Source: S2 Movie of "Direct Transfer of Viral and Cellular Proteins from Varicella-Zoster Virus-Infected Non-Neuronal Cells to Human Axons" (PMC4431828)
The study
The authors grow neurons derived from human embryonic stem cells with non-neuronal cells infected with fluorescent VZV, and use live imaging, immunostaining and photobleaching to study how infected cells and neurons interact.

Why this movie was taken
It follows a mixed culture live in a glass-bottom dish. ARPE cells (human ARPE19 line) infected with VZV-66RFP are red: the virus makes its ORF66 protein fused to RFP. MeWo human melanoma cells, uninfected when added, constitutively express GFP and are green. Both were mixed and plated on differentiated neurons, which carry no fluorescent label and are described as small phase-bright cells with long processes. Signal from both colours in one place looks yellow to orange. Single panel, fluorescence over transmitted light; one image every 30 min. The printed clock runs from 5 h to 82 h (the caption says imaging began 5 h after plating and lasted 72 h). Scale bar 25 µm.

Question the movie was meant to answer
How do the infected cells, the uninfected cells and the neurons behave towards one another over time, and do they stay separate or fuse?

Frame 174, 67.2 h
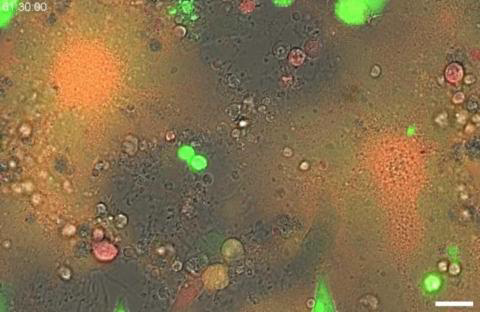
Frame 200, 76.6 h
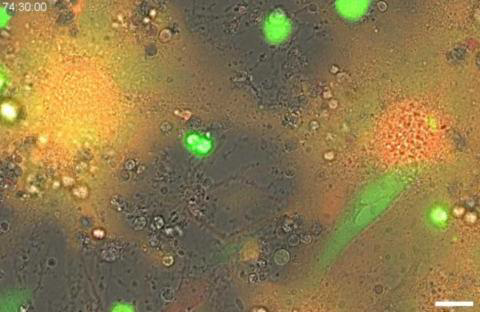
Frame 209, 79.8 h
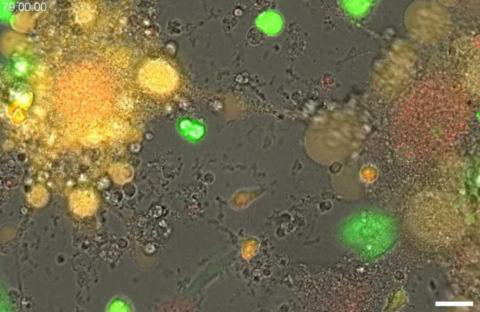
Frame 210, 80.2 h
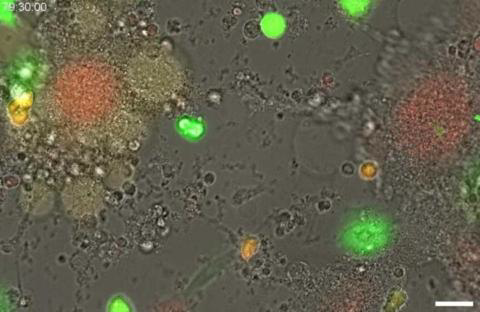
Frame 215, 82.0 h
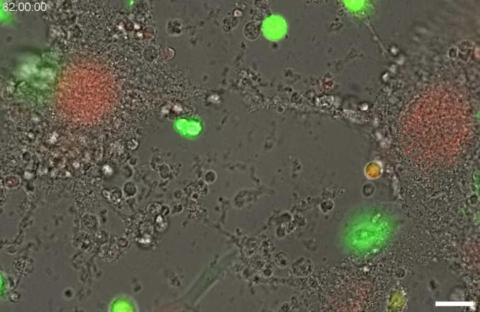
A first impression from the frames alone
ORF66-RFP seems to exist in two pools: one leaks with GFP, one stays in a compact core after lysis. Seen: at 78.5-79 h on the printed clock, blebs from both masses carry both labels, so some RFP is mobile. By 79.5-82 h GFP in the two centres is near background and the blebs are empty, yet round granular cores about 42 and 49 µm across keep RFP almost unchanged for over 2 h. Known: soluble protein leaves a ruptured cell, and nuclei often gather centrally in herpesvirus syncytia. Inference: part of the ORF66 kinase is held on nuclei, nuclear matrix, cytoskeleton or insoluble viral material, while the rest is soluble. The movie resembles an accidental detergent-extraction experiment on living material.

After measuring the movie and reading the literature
Red viral protein lingers after giant cell bursts
In one movie of cells infected with chickenpox virus, when fused giant cells burst, the free green protein and most of the red-tagged viral protein vanished, but a dimmer red disc about 45-50 µm wide stayed for at least two hours at both of the two red-rich centres in view.

What cannot be tested comes first: there is no free-RFP control, DNA dye, organelle marker or second movie with these labels, so what holds the red signal is unknown.

Late in this movie large syncytia, yellow because they mix viral ORF66-RFP with cellular GFP, contract, bleb and burst between printed 78.5 and 80 h. I separated the colours from the transmitted light using the blue channel, calibrated on unlabelled background.

The core of the observation is real. At 2 of 2 large red-rich centres, in one field and joined by a bridge, green falls to near background (146 to 5-7 and 66 to 3 units) while a red disc 45-51 µm across remains and changes by 4% or less in two hours. Outside these discs red and green are lost alike, 3.2% and 4.0% left. Blebs carry both colours before emptying, and two intact green cells stay flat.

The claim that red is nearly unchanged is wrong across lysis. The right centre loses about 70%; the left, clipped beforehand, at least 57%. Display gamma is unknown, so these are rough figures.

Evidence on origin is mixed. The right centre is redder than its surroundings at all sampled frames before lysis. The left is so until frame 195, then reverses while up to 40% of its core pixels are clipped. The right centre also shifted by tens of pixels, so the retained material is not tracked grain by grain. The right centre is packed with small dark inclusions, and the discs show no nucleus-sized lobes, though video compression weakens that test. I slightly favour a central organelle or cytoskeletal mass over clustered nuclei; Fig 6 shows ORF66-RFP over several polykaryon nuclei.

Slow diffusion cannot explain two stable hours, given 5.6 µm2/s. The serious rival is ordinary: mRFP outlasts GFP in acidic, protease-rich vesicles, so the disc may be undigested RFP rather than bound kinase. Autofluorescence lacks a control. The one small infected cell that lysed kept no red.

The paper reports only fusion and death by 3-4 days. Its figures for this experiment are the Fig 1C schematic and the movie; its FRAP analysis gives no immobile fraction. Nearest opened work beyond it places VZV gH at the trans-Golgi network and links the HSV homologue US3 to Golgi and nuclear membranes. An associated pool would be unsurprising. A limited search found no such lysis readout. The observation is real but small in number, with its cause open.

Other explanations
1. RFP in acidic organelles (lysosomes, autophagosomes): mRFP outlasts EGFP in acid and protease (established knowledge), giving red-only residue without ORF66 binding. For: vesicle-rich centre, late infection, confinement to the cores. Against: nothing decisive. 0.25.
2. Red held in or on clustered nuclei (a sub-case of structural retention, about 0.2 within the 0.45). For: Fig 6B-D, ORF66-RFP overlaps several polykaryon nuclei. Against: no nucleus-sized bodies seen, weak test.
3. Slow escape of a larger protein alone. Against: D=5.6 µm2/s gives seconds to minutes over 25 µm; signal flat for 2 h; red lost as fully as green outside the cores. 0.02.
4. Other intact membrane-bounded compartment. For: sharp edge. Against: it would have to exclude GFP beforehand; green over the cores was 66-146, though widefield light from above and below is included. 0.1.
5. Autofluorescence or pigment debris. For: no unlabelled syncytium. Against: confined to formerly RFP-rich centres, green very low. 0.1.
6. Display, clipping or focus artefact. For: clipping and unknown gamma distort fractions. Against: flat controls, and 3.2% v 4.0% outside the cores in the same frames. 0.03.

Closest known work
Nearest opened: PMC4431828 (source). Same virus, tag and movie; measures mobile ORF66-RFP by FRAP. Left as new: a red fraction that outlasts lysis at 2 of 2 centres.
PMC6681629 (passages opened): HSV-1 without US3, the ORF66 homologue, has altered Golgi and nuclear membranes and protein deposits; it does not show the kinase retained there.
PMC4038623 (passages opened): VZV gH at the juxtanuclear trans-Golgi network in melanoma cells; no ORF66, no lysis.
PMC10687341 (search result only): nuclear matrix as the detergent-insoluble nuclear fraction.
Recalled leads, not found in the open search and not opened: ORF66/US3 and matrin 3; ORF66 and MHC-I at the Golgi; central Golgi in HSV polykaryocytes. They make an associated pool unsurprising. Ten searches of titles and abstracts found no such lysis readout; that is a shallow search.

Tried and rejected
'RFP almost unchanged' through lysis: rejected.
Predicting the held amount from pre-lysis red excess: unstable, -45 to +51 (frames 145-208).
Pre-lysis red enrichment on the left at 200-208: came out reversed, under clipping.
Exact position match before and after lysis: 11-31 px off on the left, 13-59 px on the right as the mass moved.
Resolving nuclei in the averaged residue: no lobes, but chroma blocks make it weak; the frames 144-146 registration failed and is not used.
Neuron-like cell as proof of specificity: n=1, no core to begin with.
S1 as a repeat: no red channel.

